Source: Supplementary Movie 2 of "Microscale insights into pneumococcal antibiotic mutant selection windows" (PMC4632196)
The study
The authors expose the bacterium Streptococcus pneumoniae to antibiotics at inhibitory concentrations and follow growth, gene expression and survival, in bulk cultures and in single cells.

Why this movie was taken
It is part of the single-cell description of drug exposure, here for antibiotics classed as bactericidal. The strain is the antibiotic-susceptible D-PEP22 (D39 derivative, constitutive luciferase, not imaged here). Phase contrast only, no fluorescent marker. Cells lie on a polyacrylamide slide made with growth medium and soaked in drug, at 37 °C. Four panels: kanamycin (KAN, top left, 220 µg/ml) and streptomycin (STR, top right, 56 µg/ml), which target protein synthesis; trimethoprim (TMP, bottom left, 0.83 µg/ml) and ciprofloxacin (CIP, bottom right, 0.83 µg/ml), which target DNA synthesis. Doses are "F10": set to limit the rise in culture density to tenfold in 10 h. One image every 10 min for 20 h; the printed clock (h:min) runs from 01:00 to 21:00, counted from the start of cultivation. Scale bar 5 µm. The no-drug control is in another movie.

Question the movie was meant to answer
How do individual cells and their progeny grow, divide and change in shape under each drug, and how much do they differ from one another?

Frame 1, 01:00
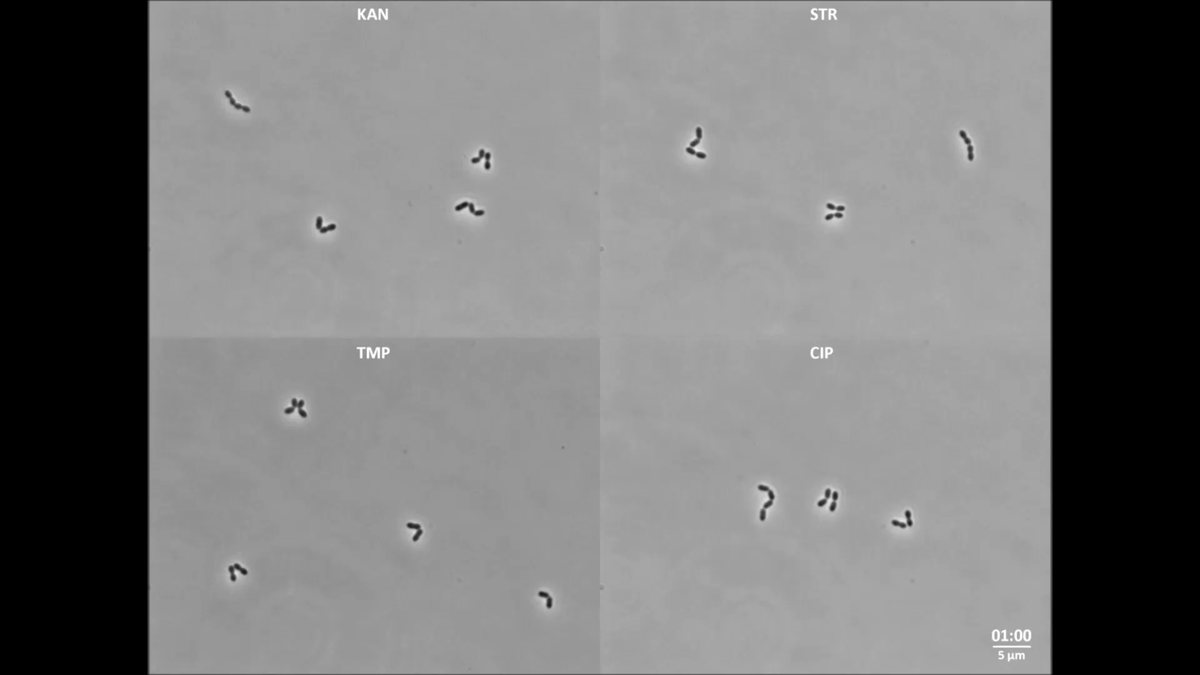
Streptococcus pneumoniae is an ovoid coccus that builds new wall at midcell: the FtsZ ring guides elongation and septum formation there, and daughters often stay attached at their poles as pairs or short chains. Growth therefore needs ribosomes to supply protein, replicated chromosomes to segregate, and wall synthesis coordinated with both. The movie tests what happens when one supply is restricted. Kanamycin and streptomycin bind the 30S ribosomal subunit and disturb decoding. Trimethoprim blocks dihydrofolate reductase, which limits thymidylate and so DNA synthesis. Ciprofloxacin traps topoisomerase IV and gyrase on DNA. From other work, blocking DNA synthesis can leave mass and wall growth running while division fails, whereas ribosome inhibition should slow everything together. Because the doses restrict growth rather than abolish it, individual lineages may diverge.

At one hour, the cells in all four panels still look intact and normal in shape. Three or four isolated groups per drug each hold about two to four ovoid cells, roughly a micrometre long, joined in bent chains or lying in compact clusters. Their uniformly dark bodies indicate dense, retained cytoplasm, with no obvious ghosts or filaments. Some cells are constricted at the middle, so division was under way. One frame cannot show whether growth continues, and intact shape does not prove viability.

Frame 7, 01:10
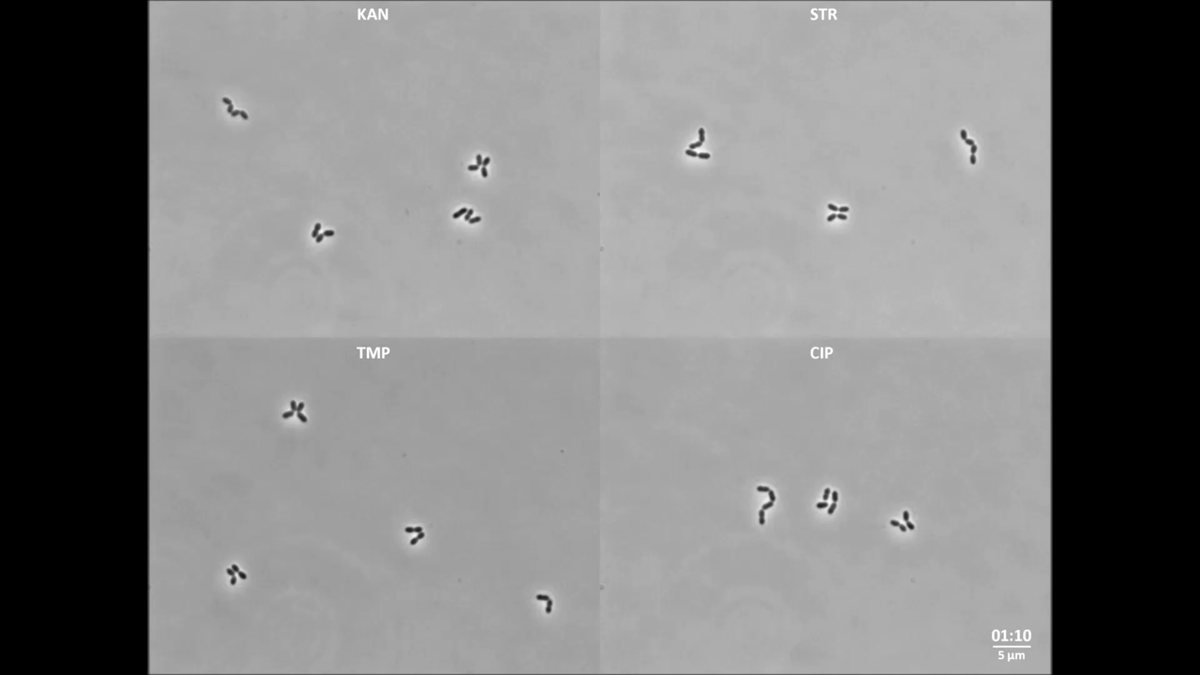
Cells under all four drugs are still finishing divisions, and at least some are still elongating, so none of the doses has stopped the division machinery this early. Under streptomycin, the four-cell chain is about a tenth longer and its constrictions have deepened into distinct junctions; the cells of the neighbouring tetrad are slightly longer too. Under kanamycin, the straighter chain has buckled into a zigzag and cells in other groups have swung around their shared poles. In trimethoprim and ciprofloxacin, some joined pairs now read as separate ovoid cells.

The kinking probably arises as wall hydrolases split the septum unevenly, leaving daughters hinged at one edge while growth pushes them apart. Cells can probably complete these divisions with proteins and chromosomes made before the drug took full effect, though partial inhibition at these doses would look the same. No filaments, swelling or loss of phase density have appeared, and ten minutes is too short to rank the drugs.

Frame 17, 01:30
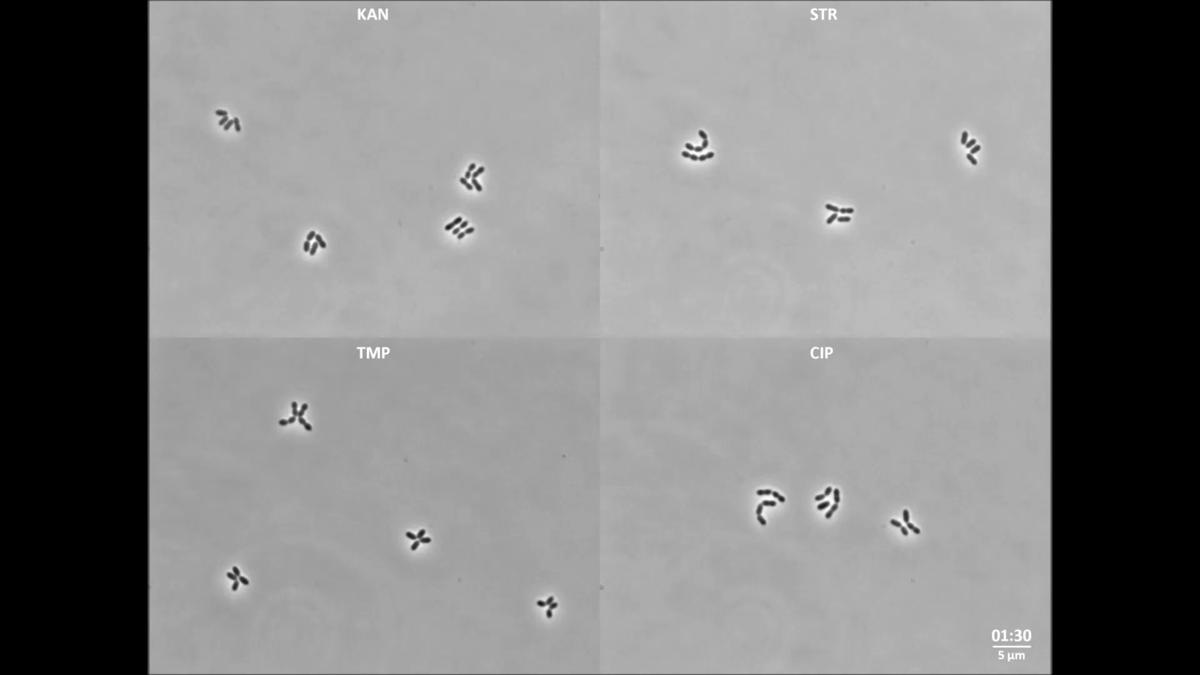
Growth and septation continue under all four drugs, and some groups now begin a further round of division beyond the septa they already had. Under streptomycin, a lower pair has become a curved row of about four cell bodies. In the largest trimethoprim cluster, all four arms have lengthened and constricted at their middles, while the bent group at the edge has resolved into about four short cells. Under ciprofloxacin, the hooked chain has opened at its middle into two arcs, each with fresh constrictions. Kanamycin cells are also elongating and constricting, and they fold alongside one another as the streptomycin chain does, so hinged separation is not specific to one drug.

Either existing ribosomes and replicated chromosomes still suffice, or residual synthesis sustains division at these partial doses. Neither DNA-targeting drug has yet uncoupled elongation from septation: no filaments have appeared. One kanamycin group looks paler, but focus could explain that; no cell has clearly lysed.

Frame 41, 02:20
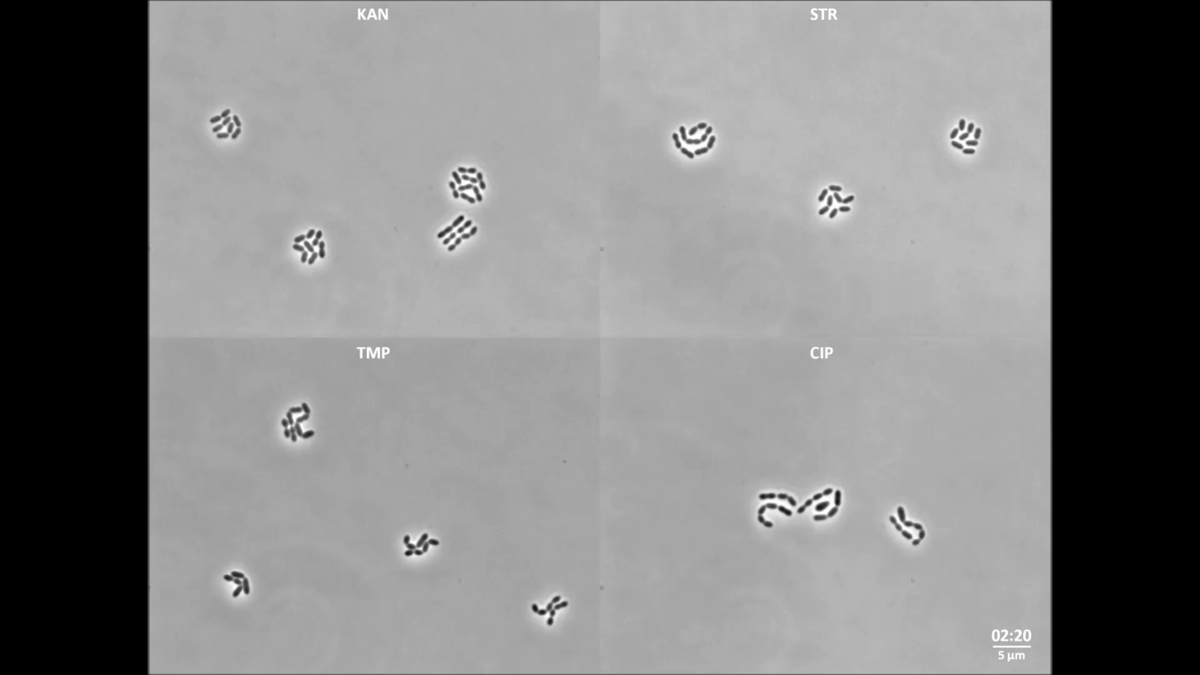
Cells under kanamycin and streptomycin have gone through roughly another division, so translation still supports growth and septation. Their groups of four to six cells are now compact patches of about eight or more. The pale kanamycin group also divided, so its paleness did not signal death. Growth is nevertheless already slowed: their cell area rises about 1.7-fold in these 50 min, against about two-and-a-half-fold in the paper's untreated control. From other work, pneumococci take up aminoglycosides poorly because they lack a respiratory chain to drive import; gradual entry could explain why the inhibition is only partial so far, as could the dose.

Trimethoprim-treated groups add fewer separate cells: the four-cell groups reach only about five to seven, with some longer or stouter bodies, while the largest curls into a loop and reopens. Thymidylate shortage may be starting to delay division more than mass growth, but starting cell-cycle stage could also matter. Ciprofloxacin cells lengthen as open chains until two groups nearly touch; one cell inside a loop looks unusually broad and unconstricted, perhaps an early division failure. Lineages are beginning to diverge, but no cell has clearly filamented or lysed.

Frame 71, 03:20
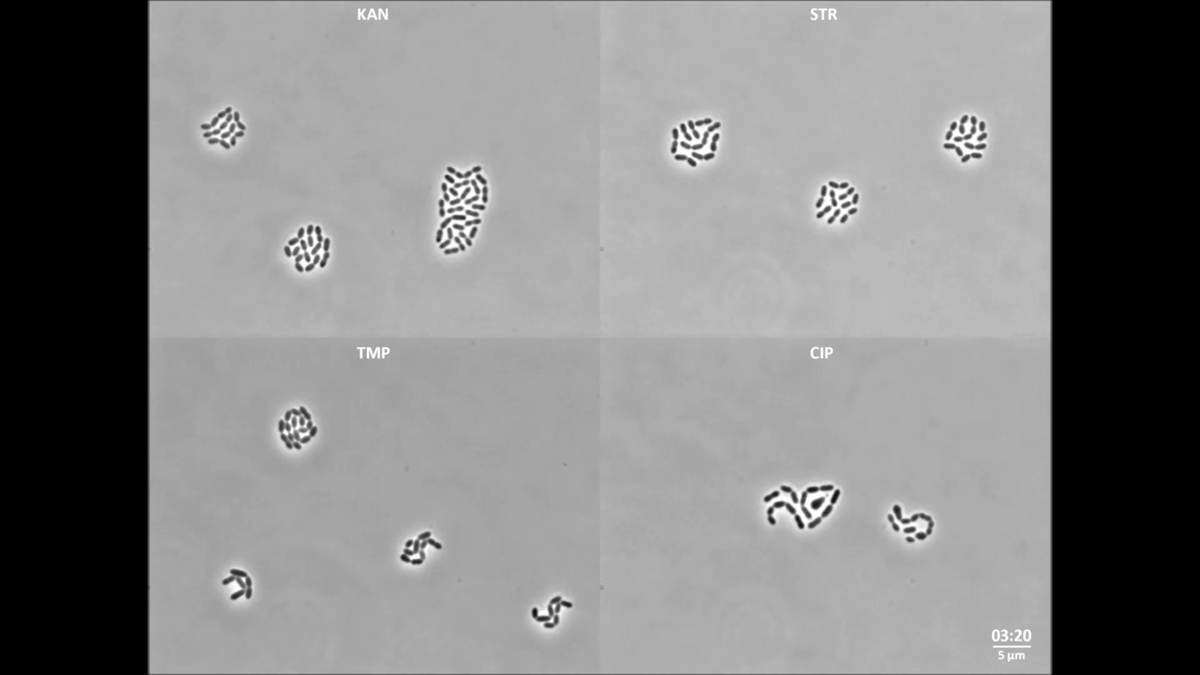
The DNA-targeting drugs now restrain multiplication more than the aminoglycosides do. Under kanamycin and streptomycin, groups gain about two thirds in both cell mass and cell number, still short and regularly constricted, so translation continues to supply coordinated growth and septation. Two kanamycin groups grow into one patch, a merger rather than faster division.

Under trimethoprim, all four groups add about a third in cell area but use it differently: the largest packs into a round microcolony of about 15 cells, whereas the smallest barely adds any and its cells grow long instead. Mass growth is thus alike while division diverges, probably because residual thymidylate synthesis or cell-cycle stage at exposure decides which chromosomes can be finished.

Two ciprofloxacin-treated groups meet early and then add only about a fifth. The broad cell inside the loop remains undivided and looks swollen with one tapered end, strengthening the case for division failure. The third, separate group grows by over 40% and curls into a hook that includes a stout, rounded cell. Trapped topoisomerases probably leave chromosomes broken or unseparated. Pneumococcus has no SOS response (PMC8394987), so an SOS division block is an unlikely explanation. No cell has clearly lysed.

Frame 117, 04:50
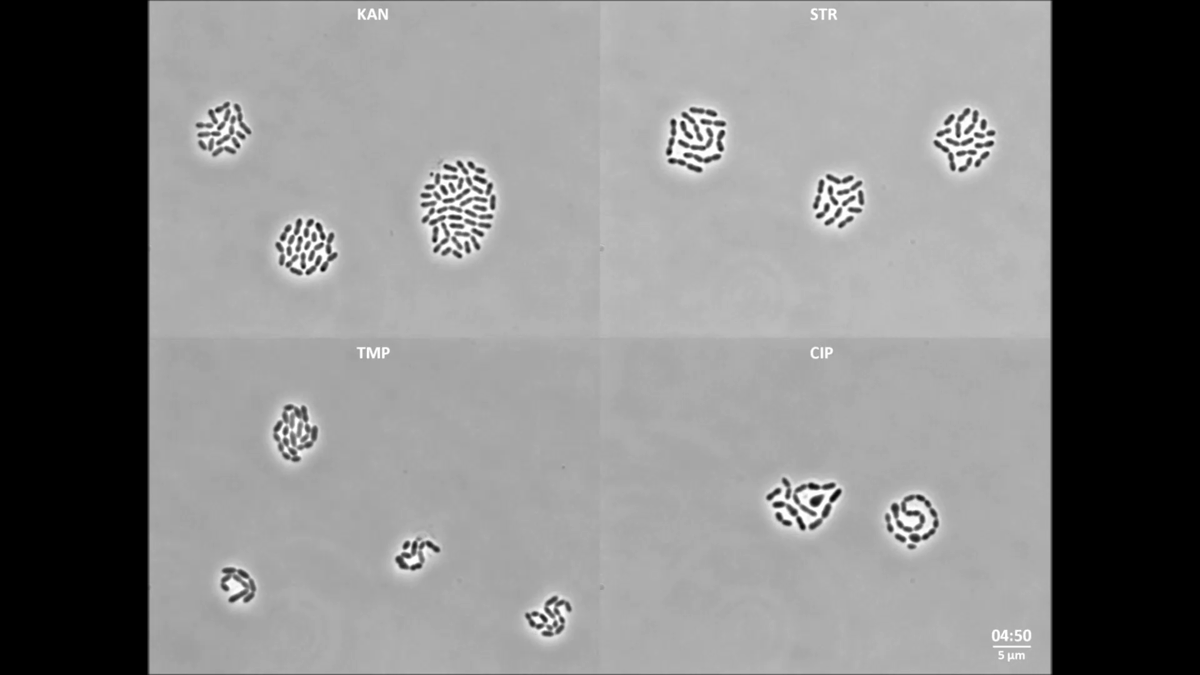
The first cells now appear to lyse while their neighbours keep growing. At the upper edge of the largest kanamycin patch, one cell turns pale at about 04:30 and only small fragments remain ten minutes later. Under trimethoprim, one cell at the upper edge of the middle, barely growing group loses its dark body by 04:50 and leaves a faint remnant, as expected when the envelope fails and cytoplasm escapes. Autolysin LytA could finish such cells, but phase contrast cannot show the trigger.

Both aminoglycosides still allow cell area to rise by about half to two thirds, but the cells use it differently. Kanamycin-treated cells still separate, whereas streptomycin groups add few separate bodies and their cells lengthen into constricted pairs, as if weaker translation or decoding errors delay daughter separation before growth. The other trimethoprim lineages keep adding cells.

Under ciprofloxacin, the third group, hooked an hour and a half ago, winds into a spiral with about three quarters more cell area, while the two merged groups mostly fold together around their still undivided, swollen cell. This spiral lineage matches or exceeds the aminoglycoside-treated groups, so the drugs cannot be ranked lineage by lineage; chromosome replication and segregation probably still succeed in some cells.

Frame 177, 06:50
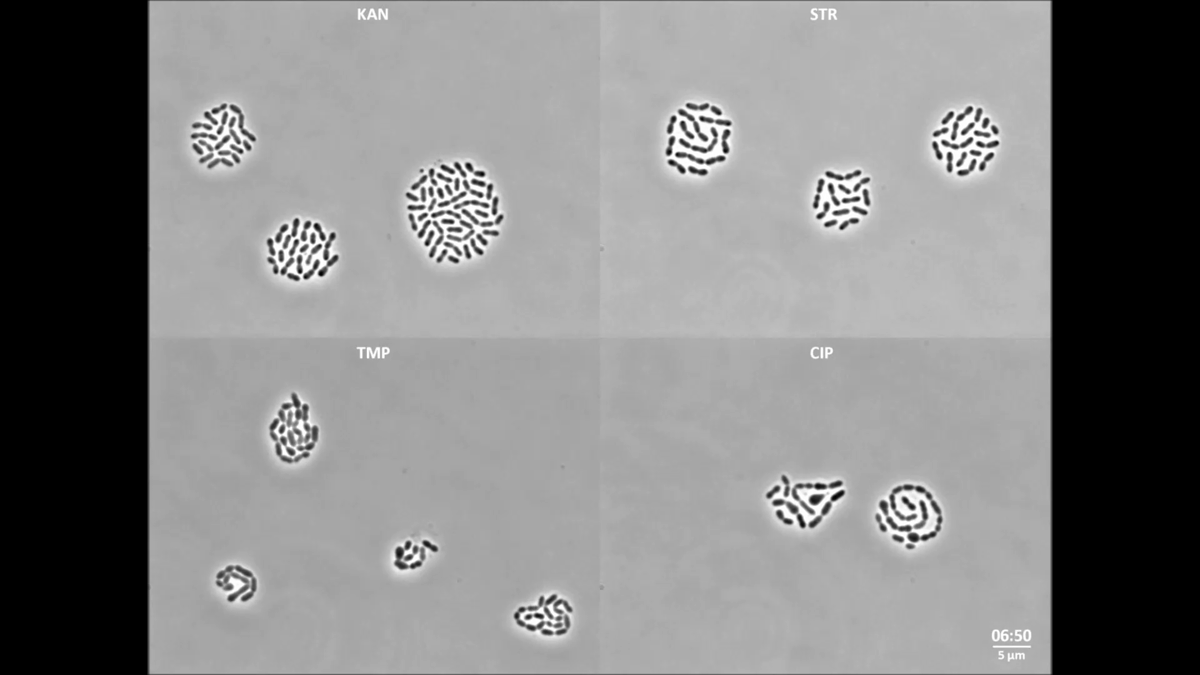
Growth now slows under all four drugs, and over two hours no group doubles. Kanamycin patches gain roughly a third in cell area and streptomycin patches about a quarter, yet the number of separate bodies barely rises: cells become longer, many staying as constricted pairs, and a few kanamycin cells begin to widen at one pole. Division or daughter separation thus slows more than growth, so limiting protein does not scale everything down evenly. Nutrient depletion is unlikely in such small groups, because untreated cells in the paper's control fill the whole field by this age.

Trimethoprim lineages keep diverging. The largest group and the one at the far edge add cells, the latter curling into a closed loop. The middle group loses a second cell at about 05:30 and makes no net gain, while the cells at its other end grow stout.

Ciprofloxacin splits its lineages most sharply. The spiral fills with new coils, mostly in the first hour, then slows; a stout, rounded cell persists in its outer turn. The neighbouring group almost stops, and its swollen cell neither divides nor lyses. Its arrested cells stay phase-dense, so growth arrest is not yet lysis, though they may already be unable to recover.

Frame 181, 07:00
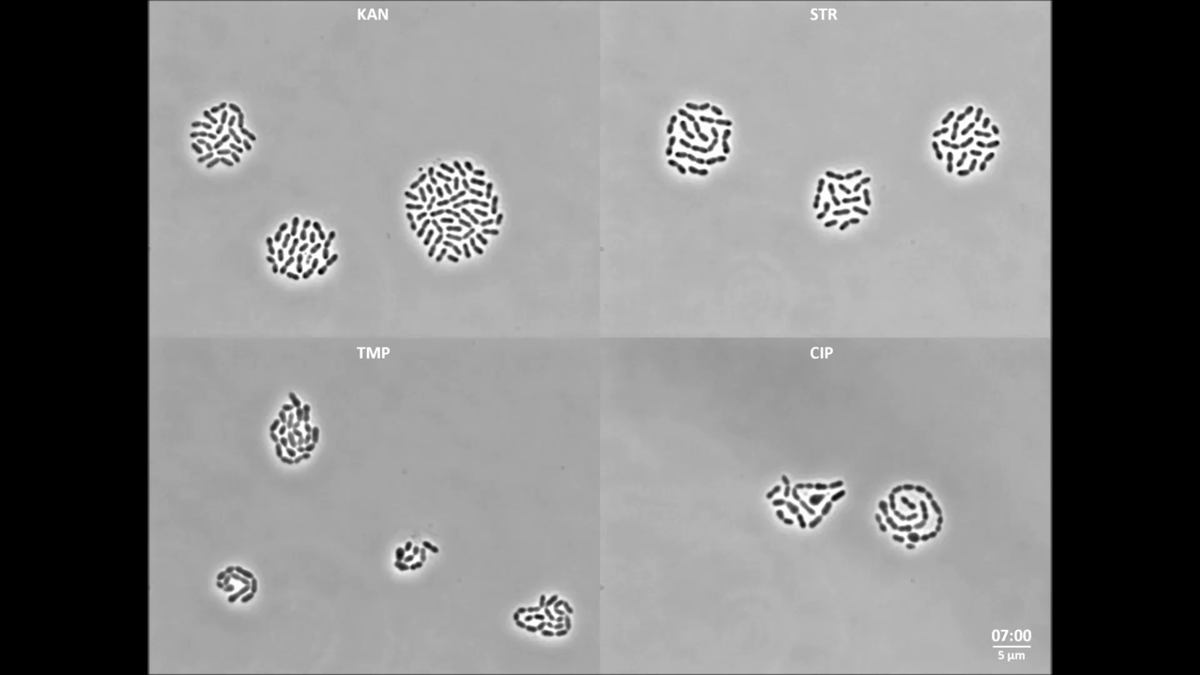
Net growth is nearly at a standstill over these ten minutes: the kanamycin and streptomycin patches keep almost the same outlines and cell arrangements, and the trimethoprim groups add no clear new cells. Slow elongation could still be hidden at this interval.

Individual cells may nevertheless be failing inside otherwise intact groups. In the lower kanamycin patch, one cell among dark neighbours seems to have given way to small fragments, consistent with abrupt envelope rupture; if so, lysis is striking single cells rather than spreading through the patch. Misread membrane proteins could weaken the envelope under an aminoglycoside, but that is a guess.

Under ciprofloxacin, both groups hold their layout, and the swollen cell and the stout cell in the spiral remain dense and undivided. One curved cell in the spiral's inner coil is paler than its neighbours, but it already was an hour earlier, so this is not a fresh loss of cytoplasm. A thinner cell, more dilute cytoplasm or a different focal height could explain it.

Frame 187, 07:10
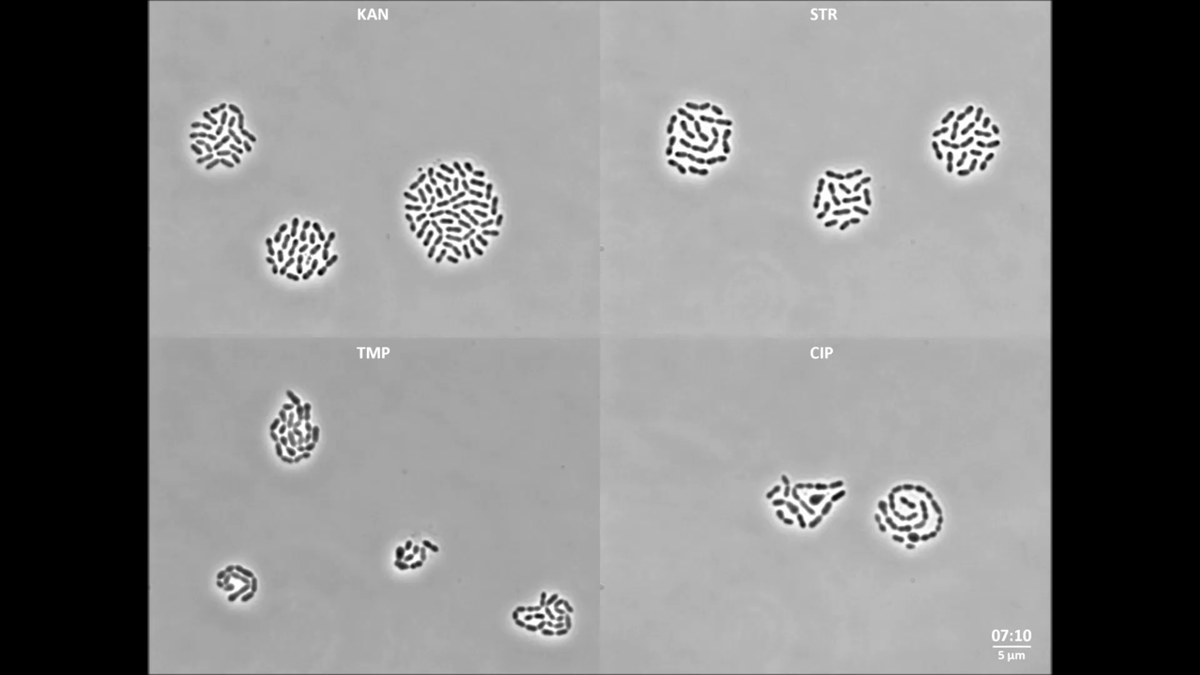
The cells show almost no net growth or division over these ten minutes. Kanamycin and streptomycin patches keep the same cells in nearly the same places, so the slowdown persists without collapse: existing cells hold their shape and dense cytoplasm even though little new mass appears. The fragments inside the lower kanamycin patch remain, but the cells around them stay dark, giving no sign that one cell's lysis sets off its neighbours. Under trimethoprim, the cell at the tip of the uppermost group tilts and protrudes slightly, perhaps from residual elongation below it.

Ciprofloxacin-treated chains also hold their layout. The inner-coil cell flagged earlier is still paler than its neighbours now that the panel's lighting is even, so uneven lighting alone does not explain it. It keeps a complete outline, which argues against abrupt rupture; partial loss of cytoplasm or a slight difference in focal height could explain it. The swollen and stout cells remain dense and undivided, consistent with sustained division failure, though density alone does not show they are viable.

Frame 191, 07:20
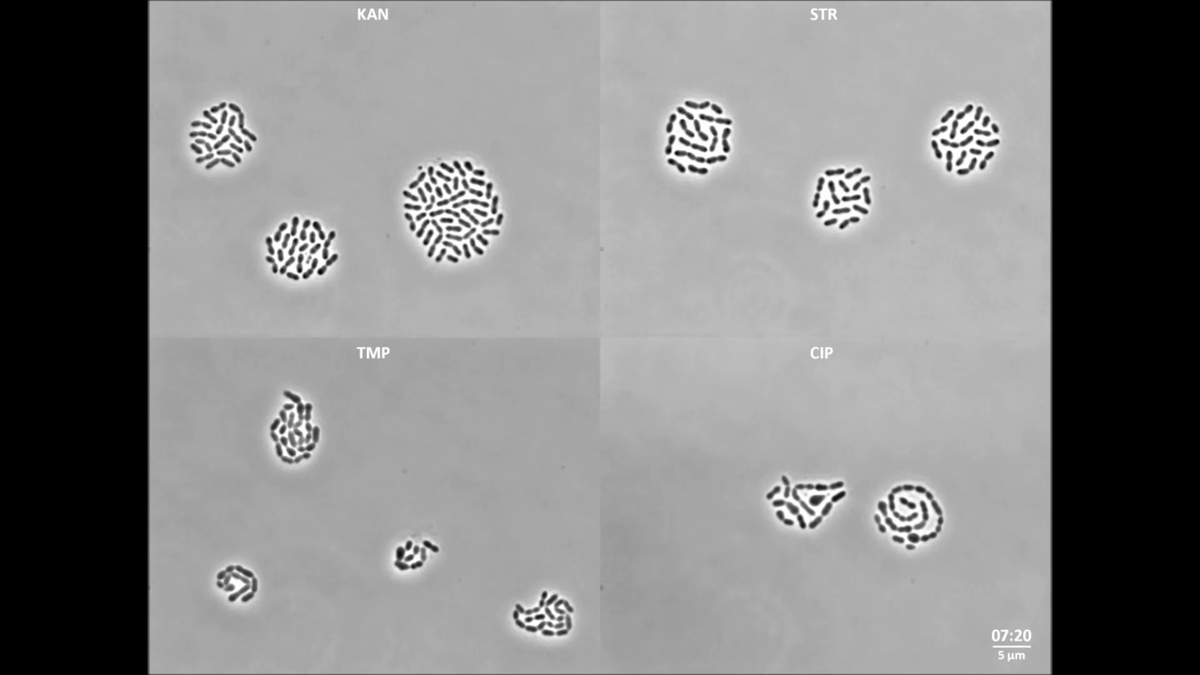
The cells still add almost no mass, but some joined cells appear to be coming apart, so late daughter separation can continue after net growth has nearly stopped. In the left streptomycin patch, a curved inner chain now reads as straighter, separate pairs, while the patch keeps its outline. In the far-edge trimethoprim group, the loop has opened along its upper side. The tip cell of the uppermost trimethoprim group leans further over, continuing its earlier tilt. Wall hydrolases probably finish splitting septa built earlier, releasing bending strain stored in the chains; slight residual elongation could also push them apart. Neither needs a new round of division.

Kanamycin patches and both ciprofloxacin groups hold their layout. The ciprofloxacin inner-coil cell stays somewhat pale but whole, so it is not progressing quickly to lysis, and focal height remains possible. The swollen and stout cells are still dense and undivided, and no new lysis is clear.

